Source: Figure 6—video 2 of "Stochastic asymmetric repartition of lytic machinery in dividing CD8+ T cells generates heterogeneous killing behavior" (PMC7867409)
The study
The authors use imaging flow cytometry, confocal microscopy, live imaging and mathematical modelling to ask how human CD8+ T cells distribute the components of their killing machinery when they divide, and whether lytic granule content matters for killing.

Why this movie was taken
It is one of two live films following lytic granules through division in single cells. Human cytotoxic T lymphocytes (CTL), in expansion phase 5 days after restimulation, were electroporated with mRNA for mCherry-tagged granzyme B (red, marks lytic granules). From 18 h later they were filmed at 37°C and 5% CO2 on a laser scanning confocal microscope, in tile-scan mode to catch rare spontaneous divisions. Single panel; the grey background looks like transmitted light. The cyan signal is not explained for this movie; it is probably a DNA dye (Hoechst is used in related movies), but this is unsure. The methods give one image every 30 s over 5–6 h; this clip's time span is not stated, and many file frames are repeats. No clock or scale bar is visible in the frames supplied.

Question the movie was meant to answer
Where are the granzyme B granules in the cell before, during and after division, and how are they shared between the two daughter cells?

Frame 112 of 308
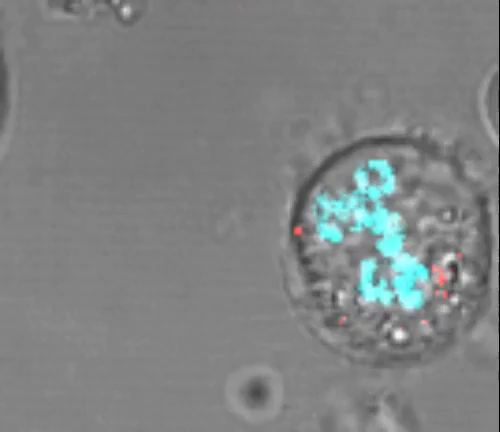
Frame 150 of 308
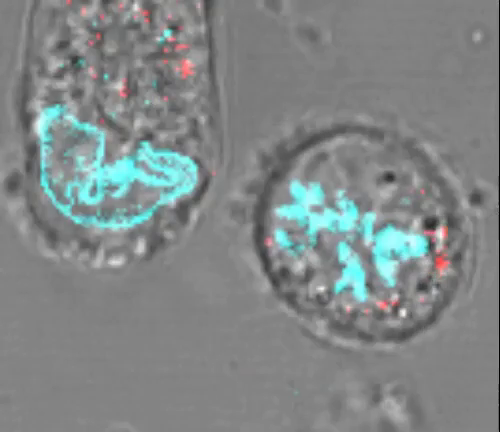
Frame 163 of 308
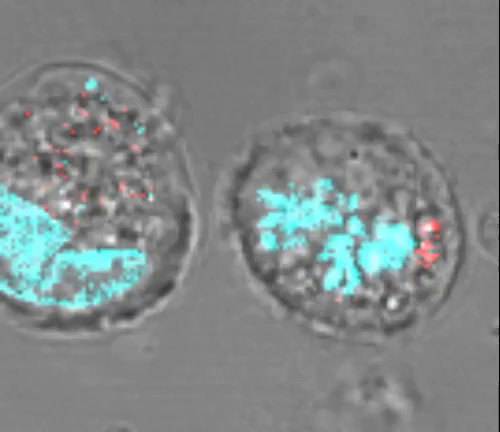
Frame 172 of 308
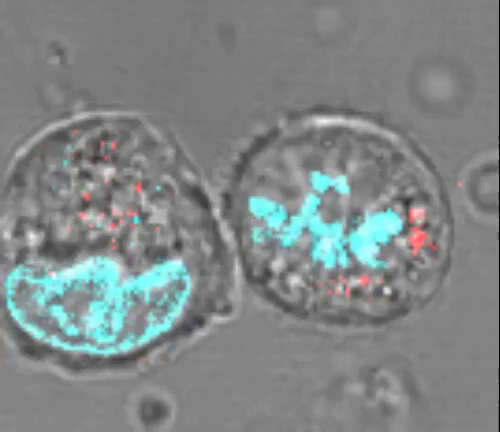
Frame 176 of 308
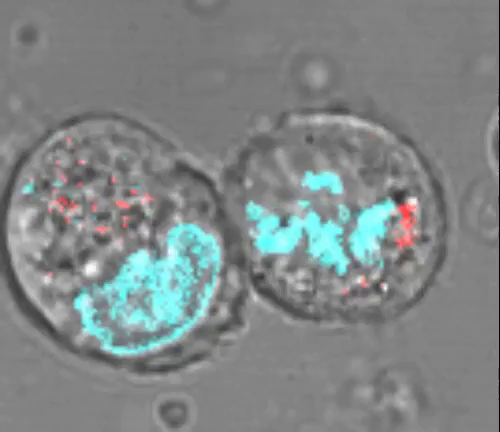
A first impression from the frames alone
The mitotic cell appears to turn as one body by about a quarter turn, carrying cortex, chromosomes and granules together. Three structures change orientation in the same sense. The organelle-rich side moves from one flank (frame 79) to a position about 90 degrees away (frames 131-189). The ruffled fringe moves from the opposite flank (frames 61-79) by a similar angle (frames 112-131). The chromosome bar turns from upright (frames 96-105) through oblique (frames 112-163) to crosswise (frames 176-189). The notes treated these as rocking of the spindle or plate, rotation through depth, and granules changing sides. A largely in-plane turn of the whole cell, with some tilt, explains all three at once and requires no granule transport across the chromosomes. Inference: a weakly adherent round cell rolls, or residual cortical flow turns it. Much of the apparent chromosome disorder and granule redistribution could be this turn. The cluster at one end of the bar is not fully explained by it and probably needs tilt as well.

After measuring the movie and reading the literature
Dividing T cell turns with its chromosomes
In one filmed human killer T cell, the chromosome plate turned about 80 degrees over roughly 13 minutes of mitosis, with the cell's rim and granular cytoplasm turning the same way by about the same amount or less, but the killing granules' earlier sudden change of side was not caused by this turn.

Some tests this claim needs failed or could not be run. The ruffle angle could not be measured, there is no depth stack or centrosome label, and the one other comparable film shows no such turn: its plate stays at 83-96 degrees in metaphase. Everything below is one cell.

A chromosome plate may appear to rotate because the spindle turns inside the cell, because the cell turns, or because the optical section moves. The first reader proposed that cortex, chromosomes and granules turn as one body.

The plate does turn, from about 97 to 184 degrees between frames 103 and 193, or about 13 minutes by the times printed on Fig 6B. Before frame 90 its angle means little.

The cell turns with it, at least in part. The rim band moves at about the plate's rate over three- to four-image gaps: 7 against 6.7 degrees per image at 103-129, and 1.6 against 2 at 129-168. Cytoplasmic texture turns the same way with similar tempo, but usually more slowly; its summed turn is 43 to 74 degrees by method. The organelle-rich sector moves only 35-45 degrees while DNA moves 64-80, and against a later reference shows no further turn. At 168-193, when a neighbour touches, the rim lags the plate at every gap. Turned back by the DNA angle, granular cytoplasm keeps its place by the plate's lower end. A mostly shared turn fits best up to frame 168; strict one-body rotation through frame 189 is not shown, and partial slip remains possible.

The granule claim fails at the key step. Granzyme B lies left of the plate until frame 95, drops to 8 pixels, and is at lower right by 103, while plate and texture barely turn. Relative to the plate it jumps about 105 degrees, then stays near one end. A depth change is likeliest but inferred; transport is not excluded.

The cause of the turn is untested. Contact with the neighbour comes too late to have started it.

The paper's passages that I read do not discuss turning; Fig 6B skips these times, and Fig 6 supplement 1 shows other cells. Whole-cell rotation carrying spindle and cytoplasm is known in worm embryos and mouse zygotes, later in division and driven by the cytokinetic ring. What is left as new is one pre-anaphase instance in a T cell. Its main use is caution: in single-section films, read granule positions in the cell's own frame.

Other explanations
1) Spindle turning in a stationary cell: disfavoured for 103-168 because rim and cytoplasm turn too. The rim band straddles the cell edge and includes subcortical cytoplasm, so a still membrane is not strictly excluded. About 10%.
2) Plate turning faster than the rest (spindle rotation plus partial co-rotation): supported by the organelle sector, inner-texture rates and the 168-193 rim lag; noisy texture matching biased towards zero could give the same. About 25-30% as the main account of 103-168, more likely for 168-193.
3) Tilt or changing section only: good for 86-103; poor for the later progressive turn with steady layout. About 10%.
4) Registration or display artefact: synthetic control passed. Lab-frame debris could not serve as a fixed reference: matches were weak or hit the search limit. About 3%.
5) Active granule transport across the plate at 95-103: not excluded; near-total loss of red in between favours a depth change. About 15% for that step.

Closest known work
PMC11194556 (opened, passages): whole-cell rotation carrying cytoplasm and spindle in C. elegans two-cell embryos and compressed mouse zygotes. Same: contents and spindle turn together. Differs: cells in a shell, during anaphase or furrowing, driven by the cytokinetic ring. Left as new: one instance in a free human T cell before anaphase, without a tested cause.
Not opened (search results only): PMC7394549 (chiral flows in worm embryos), PMC11076292 (metaphase actin waves mixing mitochondria), PMC5109238 and PMC6320846 (spindle rotation in cultured cells). Ten title/abstract searches found no report in dividing T cells.

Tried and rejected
Dark-ring circle fit for the centre (poor), replaced by a texture mask with hand-set centres for some images. Early texture registration, frames 56-103, uninterpretable at two-image gaps. First organelle-energy registration, 124-128 deg, inflated by unreliable early steps. Ruffle cross-correlation inconsistent. Brightest-granule track lost identity. Debris reference unreliable. My first version said the cortex could not be measured; the rim band was then measured and changes that statement, though ruffles remain unmeasured.

